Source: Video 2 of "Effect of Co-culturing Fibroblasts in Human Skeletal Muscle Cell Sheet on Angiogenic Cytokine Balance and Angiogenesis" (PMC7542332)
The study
The authors sort human skeletal muscle cells into myoblasts (HSMMs) and fibroblasts (HSMFs), mix them in set proportions, and study cytokine production, cell movement in monolayers, and endothelial network formation in layered sheets.

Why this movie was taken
To track HSMMs in dense monolayers (seeded at 3.5 × 10^5 cells/cm²) with different HSMF proportions. Six labelled panels: top row, no HSMF, 5% and 10% HSMF; bottom row, 15%, 50% and 80% HSMF. Green: HSMFs labelled with CellTracker Green. Grey/white: nuclei of all cells (Hoechst 33342). Coloured dots and lines appear to be tracking overlays (ImageJ Manual Tracking); the caption says 100 HSMMs were tracked per area. Imaged every 1 h from 48 to 72 h of incubation, 20X objective. The file has more frames than hourly time points, so frame-to-time matching is uncertain. No clock or scale bar is visible in the first and last frames; analysed regions were 0.8 mm × 0.8 mm, but whether the panels show exactly these is not stated.

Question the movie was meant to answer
How do HSMMs move, and in what directions, in monolayers with different proportions of HSMFs?

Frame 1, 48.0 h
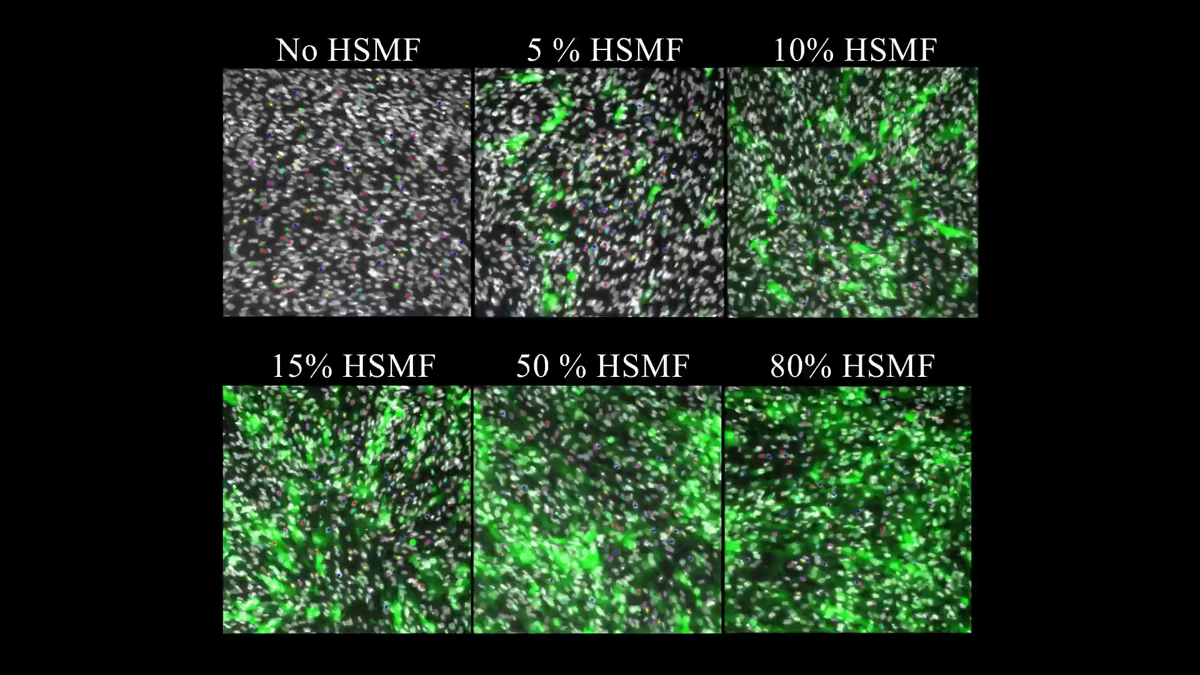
Human skeletal myoblasts (HSMMs) and muscle fibroblasts (HSMFs) share crowded monolayers here, seeded so densely that a cell can hardly move without its neighbours moving or yielding. Myoblasts are motile, spindle-shaped precursors that crawl by actin-driven protrusion and integrin traction, and in other dense cultures such cells align along shared axes and stream. Fibroblasts also crawl, pull on their neighbours and deposit matrix such as fibronectin and collagen, so they could guide myoblasts, obstruct them or loosen their order. Raising the HSMF share from none to 80% tests how this company changes myoblast speed and direction.

At 48 h Hoechst-stained nuclei already crowd every panel, so what follows should mostly be rearrangement within a packed layer rather than spreading into open space. Many nuclei are elongated and locally co-oriented: without HSMFs they share a shallow slant over much of the field, while at 15% their axes vary by region, almost fanning out. CellTracker shows HSMFs as scattered elongated cells and small groups at 5–10%, and as broad, uneven patches at 50–80%, so a myoblast's local neighbourhood can differ from the panel average. The tracking marks are still mostly isolated points, so they give starting positions but no movement yet.

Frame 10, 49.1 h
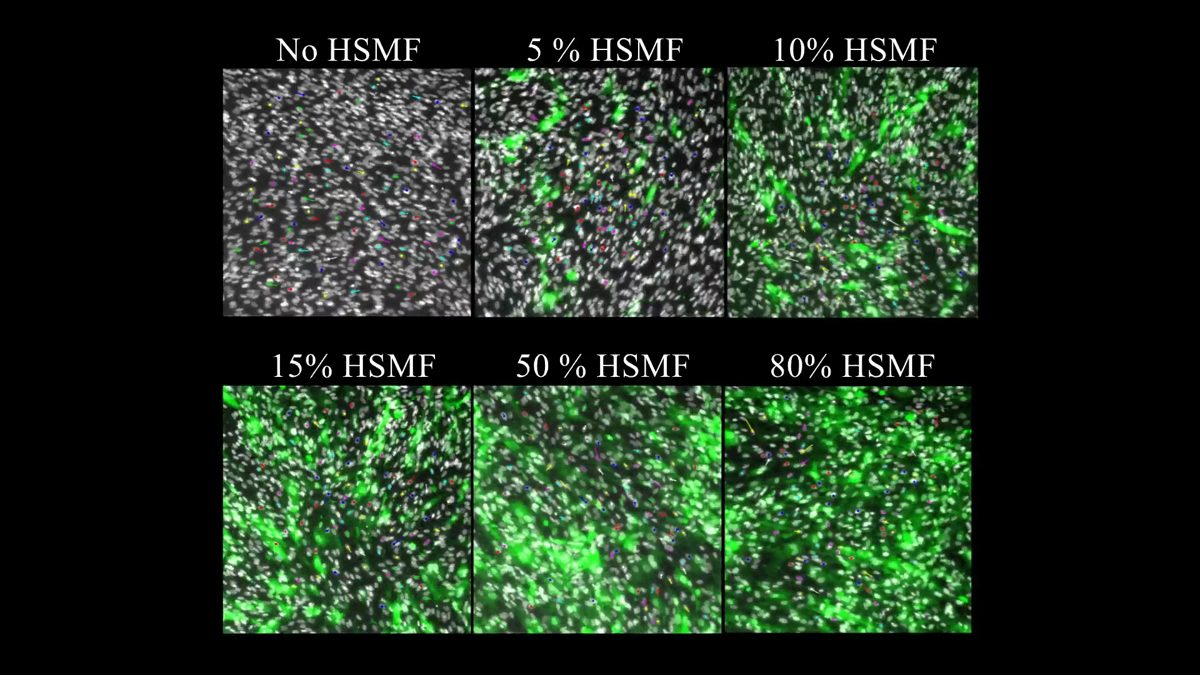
The myoblasts are now shifting within the packed layers, mostly by small steps: many starting points have become short dashes, typically no longer than about a nucleus, while other marked cells have barely moved. That fits cells caged by their neighbours, each advancing only when nearby cells yield. Without HSMFs, many dashes follow the shared shallow slant of the nuclei, as expected if elongated myoblasts protrude mainly at their ends and slide past one another lengthwise. Such a dash shows the axis of travel, not which way the cell went.

In the mixed layers the dashes point in more varied directions. A few myoblasts outpace the rest, including one at 80% in a region with little CellTracker signal and one at 50%. Perhaps they found softer gaps, but single tracks cannot show a fibroblast effect. The HSMF patches largely keep their places, though at 10% some labelled cells now form a more drawn-out slanting band. With probably only one hourly step recorded, persistence cannot be judged.

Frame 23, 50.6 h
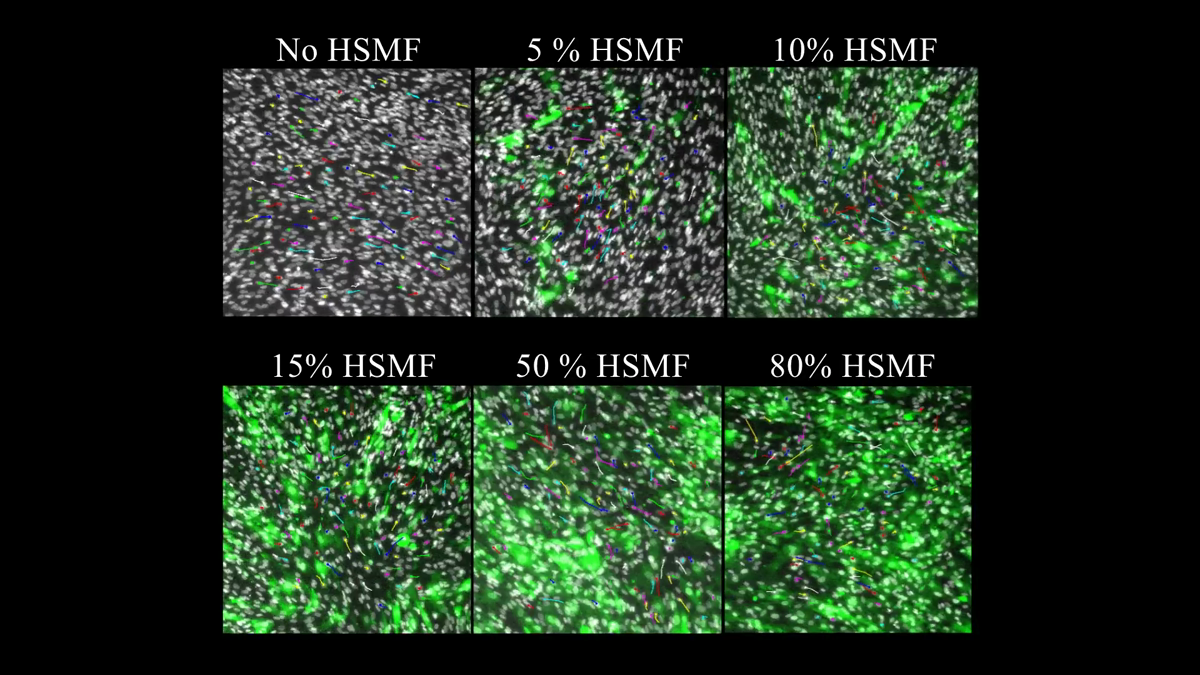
The myoblasts are starting to travel rather than just shuffle, but unequally: roughly one track in five reaches two or more nuclear lengths, while a typical one spans about one and some cells remain nearly where they began. This spread fits a crowded layer that yields locally, letting some cells slide forward while neighbours stay caged. Positions update in two jumps, probably successive hourly images, so pauses within an hour are invisible.

Without HSMFs, most longer tracks are fairly straight and run along the local nuclear axis, tilting gently between regions. This supports lengthwise sliding, probably guided by contact with aligned neighbours. At 5%, many central myoblasts take steeper paths, with a few crossing them. At 15% the paths differ between regions, much like the nuclei.

At 50%, several myoblasts make long tracks, some bent, so a high fibroblast share does not simply immobilise them. Many run through weakly labelled areas, but unlabelled myoblasts would be chosen there anyway, which weakens my earlier suggestion of softer gaps. The large HSMF patches mostly hold their places.

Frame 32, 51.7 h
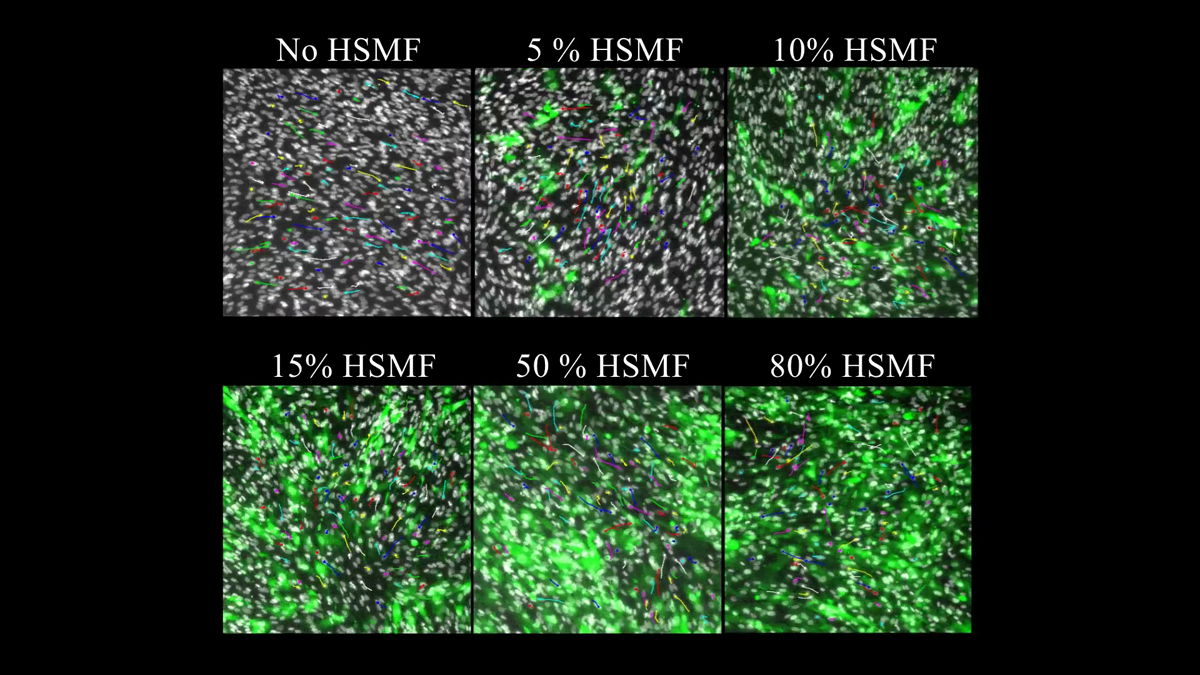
Some myoblasts are now showing persistence: they keep extending the paths they had already begun instead of jittering in place. Without HSMFs, the lengthening tracks stay mostly straight along the shared shallow slant, as expected if a cell keeps its front-rear polarity while aligned neighbours limit sideways escape. Even here, short tracks remain beside long ones, so local caging has not disappeared.

At 5%, steep paths through the centre continue to lengthen, while some myoblasts above them travel almost at right angles. This looks like separate aligned neighbourhoods more than general disorder. At 10%, bent and crossing paths mix near the centre. At 50% and 80%, some myoblasts also gain distance, but nearby tracks differ in heading, and a few bend sharply.

HSMFs are not a fixed scaffold: at 15%, labelled cells change outline. One labelled body beside a long track is small and round again, as it had been from 48 h, after looking large and two-lobed for a single image. It is probably a rounded cell that another labelled cell passed over, or that left the focal plane, so it is poor evidence of a spread fibroblast retracting.

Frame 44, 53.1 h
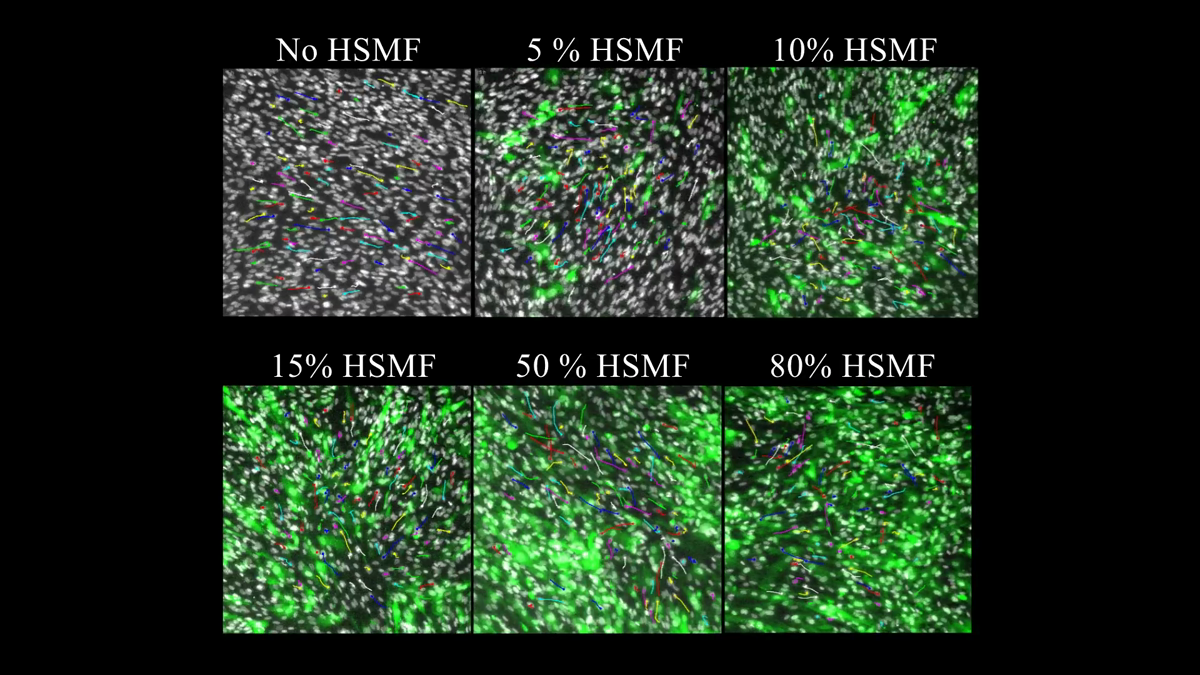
The HSMFs are remodelling faster than the myoblast layer around them, most clearly at 10%. There, the slanting band of labelled cells has broken into separate pieces, while a labelled cell or small group above the centre now looks branched. Fibroblasts probably extended some processes and withdrew others, though cells sliding over one another could look similar. The band I described earlier was therefore a brief arrangement, not a stable guide for myoblasts. All this appears in one update, so the order within that step is hidden.

Myoblasts advance only modestly. Without HSMFs, growing tracks still follow the shared shallow slant, adding support for persistent lengthwise sliding. At 5%, the steep central paths and the nearly crosswise paths above them remain distinct. At 10%, central tracks still cross and bend, and at 80% a cluster in a weakly labelled region becomes more tangled. Changing neighbours could deflect these cells, but uneven local alignment would do the same.

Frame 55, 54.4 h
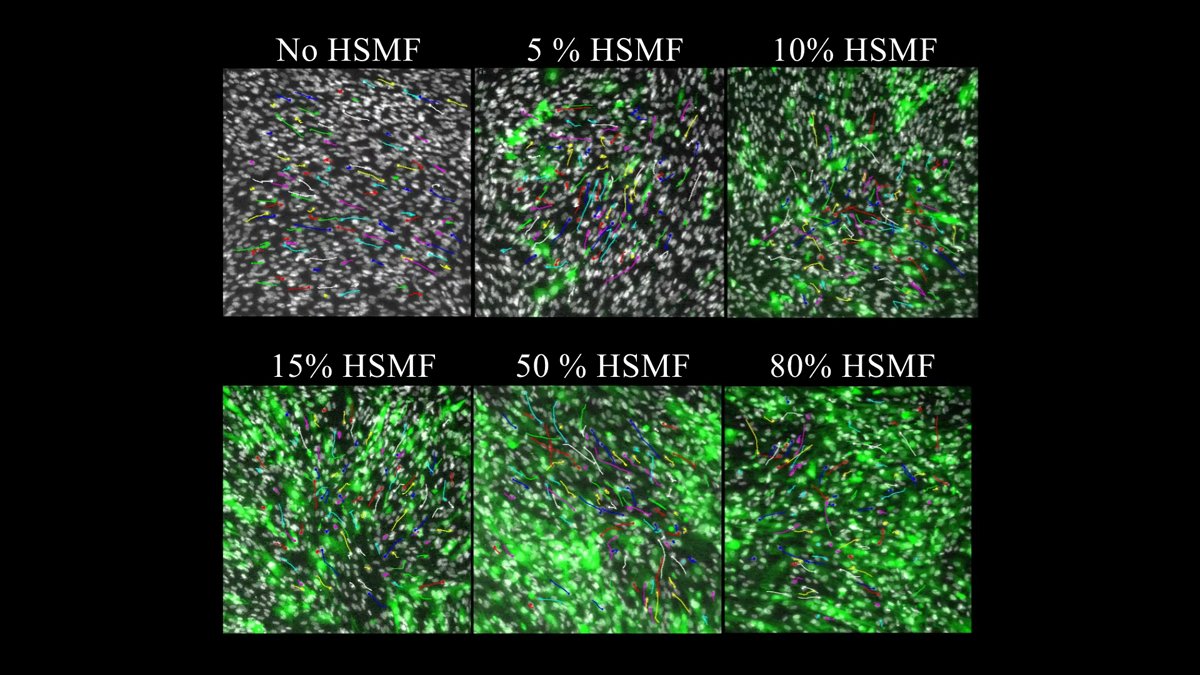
Myoblasts keep advancing within local neighbourhoods, and the lengthening tracks now show that a high fibroblast share does not abolish directional order. At 50%, many through the weakly labelled central region share a diagonal that turns steeper toward its lower end, so my emphasis on differing headings there was too strong. Aligned neighbours probably channel these cells, although the broad HSMF patches alongside could also constrain them.

At 80%, the tangled cluster now reads better as a bundle: most of its paths run obliquely and roughly parallel, and several cells shuttle back and forth with little net progress. Most nuclei in that region lay on a shallow axis at 48 h, so these myoblasts cut across it. Nuclear alignment is therefore not a complete guide to where a cell goes.

Without HSMFs, tracks still grow along the shared slant. At 15%, most remain short and follow a fan, steep on one side and oblique on the other, as expected if cells obey regional axes.

HSMFs continue to rearrange: at 10%, the branched group above the centre has separated into smaller pieces, and at 15% the elongated bundle looks more broken up. Shape change and cells sliding apart could both contribute, while softer focus at 10% makes fine processes harder to judge. None of this shows that fibroblasts redirect myoblasts.

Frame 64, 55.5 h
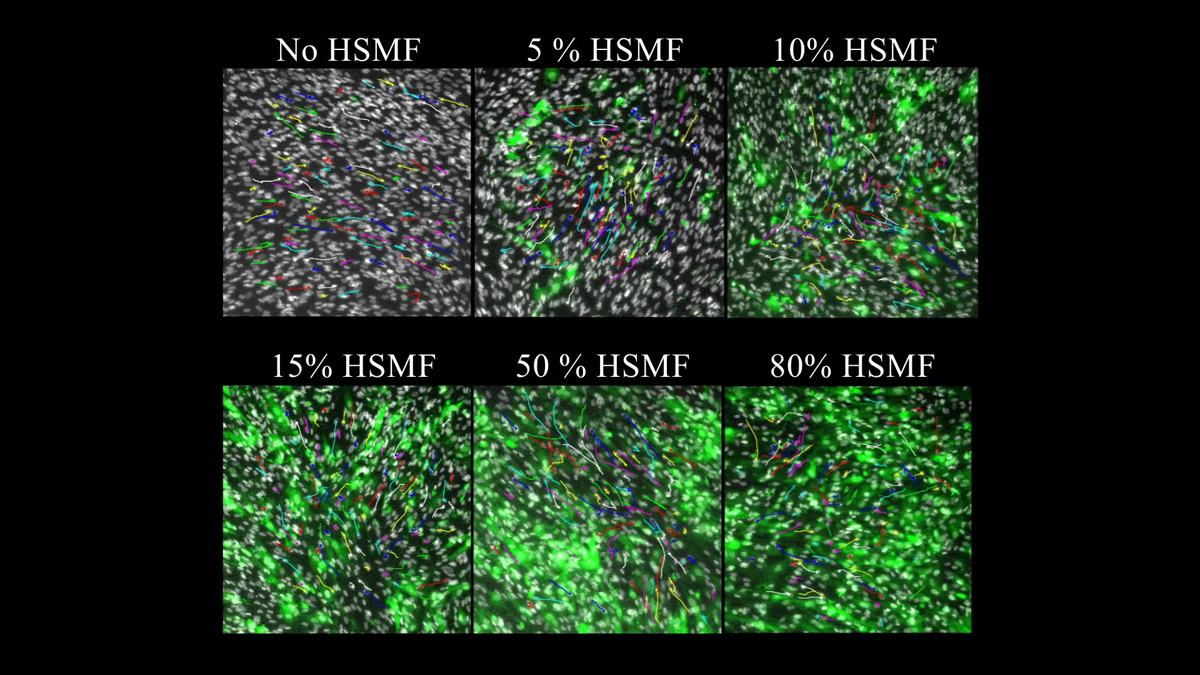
Myoblasts make only a small further advance, all in one update and so probably a single hourly step. Most extend existing paths by less than a nuclear length, and each layer keeps its earlier pattern: a shared shallow slant without HSMFs, steep central paths at 5%, a fan at 15% and a bending diagonal at 50%. Local alignment therefore outlasts individual steps, as expected if elongated neighbours keep steering one another.

Alignment does not fix every cell's course. Without HSMFs, one myoblast low in the field now has a hooked track, so it has turned sharply with no labelled fibroblast present. Repolarisation or a push from neighbours could do this, and bent tracks in mixed layers need not be caused by fibroblasts. At 80%, several cells in the oblique bundle still gain little net distance.

HSMFs shift and change outline at 10% and 15%, but at 15% many elongated ones still lie along the fan, suggesting that both cell types share its regional axes.

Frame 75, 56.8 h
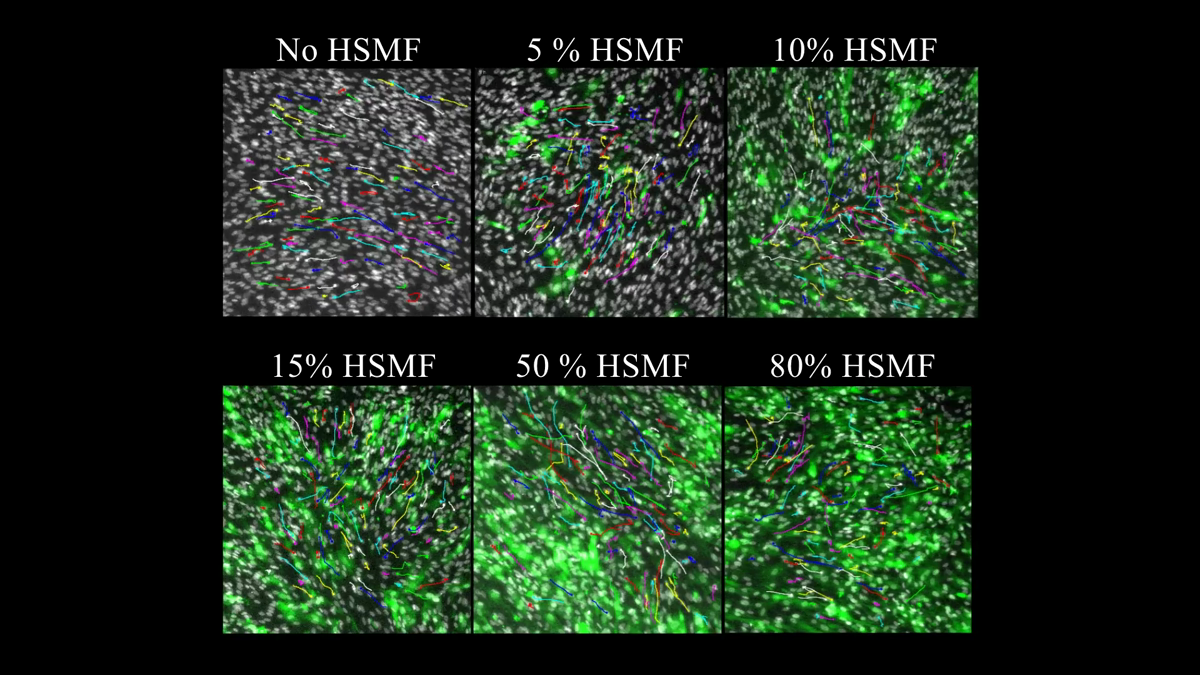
Myoblasts advance in two steps, probably successive hourly images, and at 15% HSMF the fan becomes a pattern of travel as well as of nuclear orientation. Several tracks there are now clearly longer, steep on one side and oblique on the other, so my earlier "most remain short" no longer fits. This supports lengthwise sliding along regional axes. Labelled HSMFs within the fan change outline, mainly in the later step, yet its overall layout survives.

Speed and net travel are coming apart. Without HSMFs, the hooked myoblast has curled into a nearly closed loop, so it kept moving but gained little distance. At 5%, a few myoblasts coil within about a nucleus or two while others lengthen straight paths, probably reflecting local caging or unstable polarity.

At 80%, myoblasts low in the field share a shallow slant, whereas another farther up curves in an arc. Order is therefore patchy, even among many fibroblasts.

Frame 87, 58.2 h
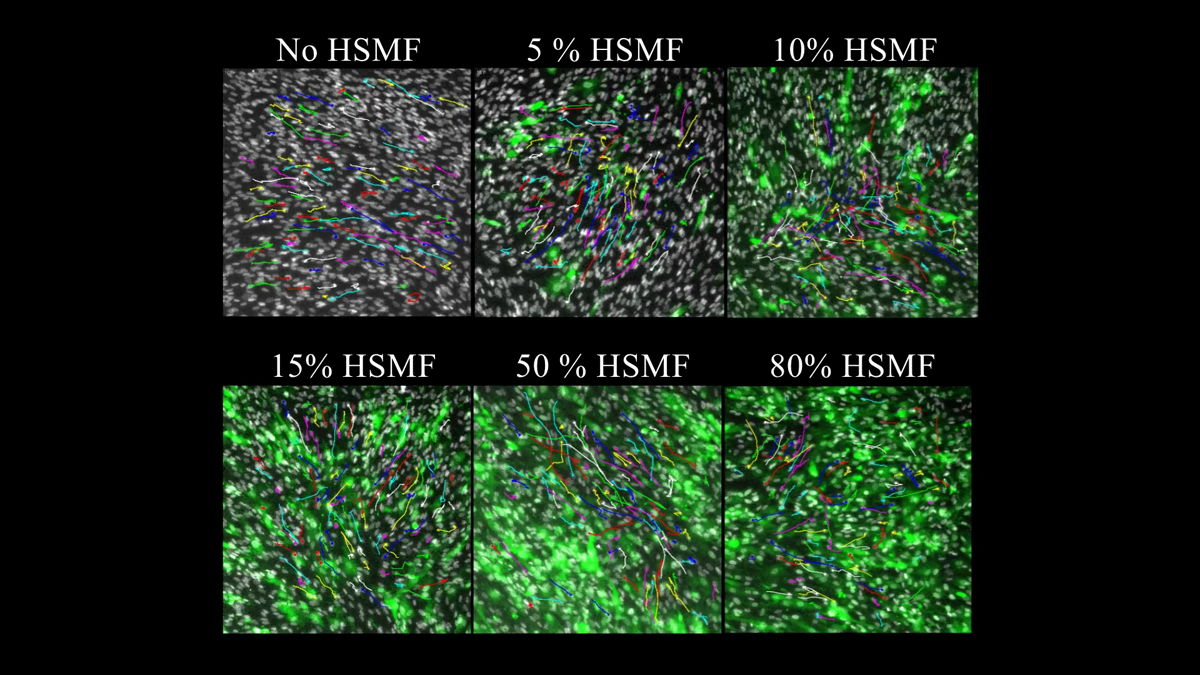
At 10% HSMF, the myoblasts travel on three differing local axes that meet near the centre: steep from above, oblique along the lower right, and shallow below. Their tracks cross and bend most where these axes converge. In other dense spindle-cell layers, such mismatches form topological defects, where a cell's neighbours give conflicting guidance. A similar geometry could explain the central tangle without fibroblasts redirecting individual myoblasts, although labelled cells lie nearby.

Elsewhere the myoblasts advance only slightly, mostly in one late update, so net travel remains slow. The shared slant without HSMFs, the fan at 15% and the diagonal at 50% all persist. Without HSMFs, the looped myoblast still gains no net distance.

HSMFs again change outline more visibly than the tracks lengthen: at 5%, the bright group in the upper part of the layer looks more broken up, and at 10–15% labelled cells rearrange. Probably they crawl and retract while the wider alignment outlasts these local exchanges.

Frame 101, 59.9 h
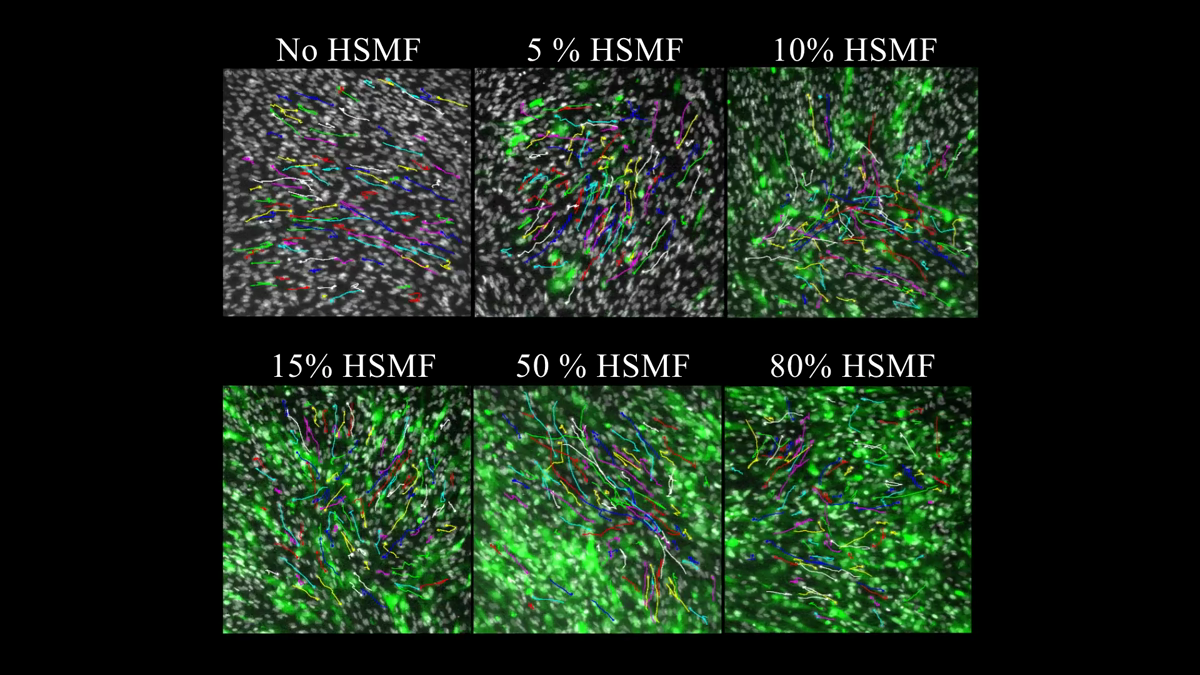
The myoblasts are still sliding within stable local axes, but some are spending their motility on turns and reversals instead of net travel. At 5%, central paths lengthen modestly along their steep axis, and those toward one flank extend along a more oblique one. At 15%, a myoblast on the oblique side of the fan has nearly closed its track into a loop, while a neighbour zigzags. The looped cell without HSMFs also stays local, and at 80% a small knot of track grows denser with little displacement. Such cells probably repolarise when neighbours block them, and the HSMF-free loop shows that this does not require fibroblasts.

One caution on my earlier notes: these tracks keep their whole history, so their lasting pattern alone does not prove lasting order. The better evidence is the nuclei, which still share the shallow slant without HSMFs and the fan at 15%. HSMFs again shift within the upper group at 5%.

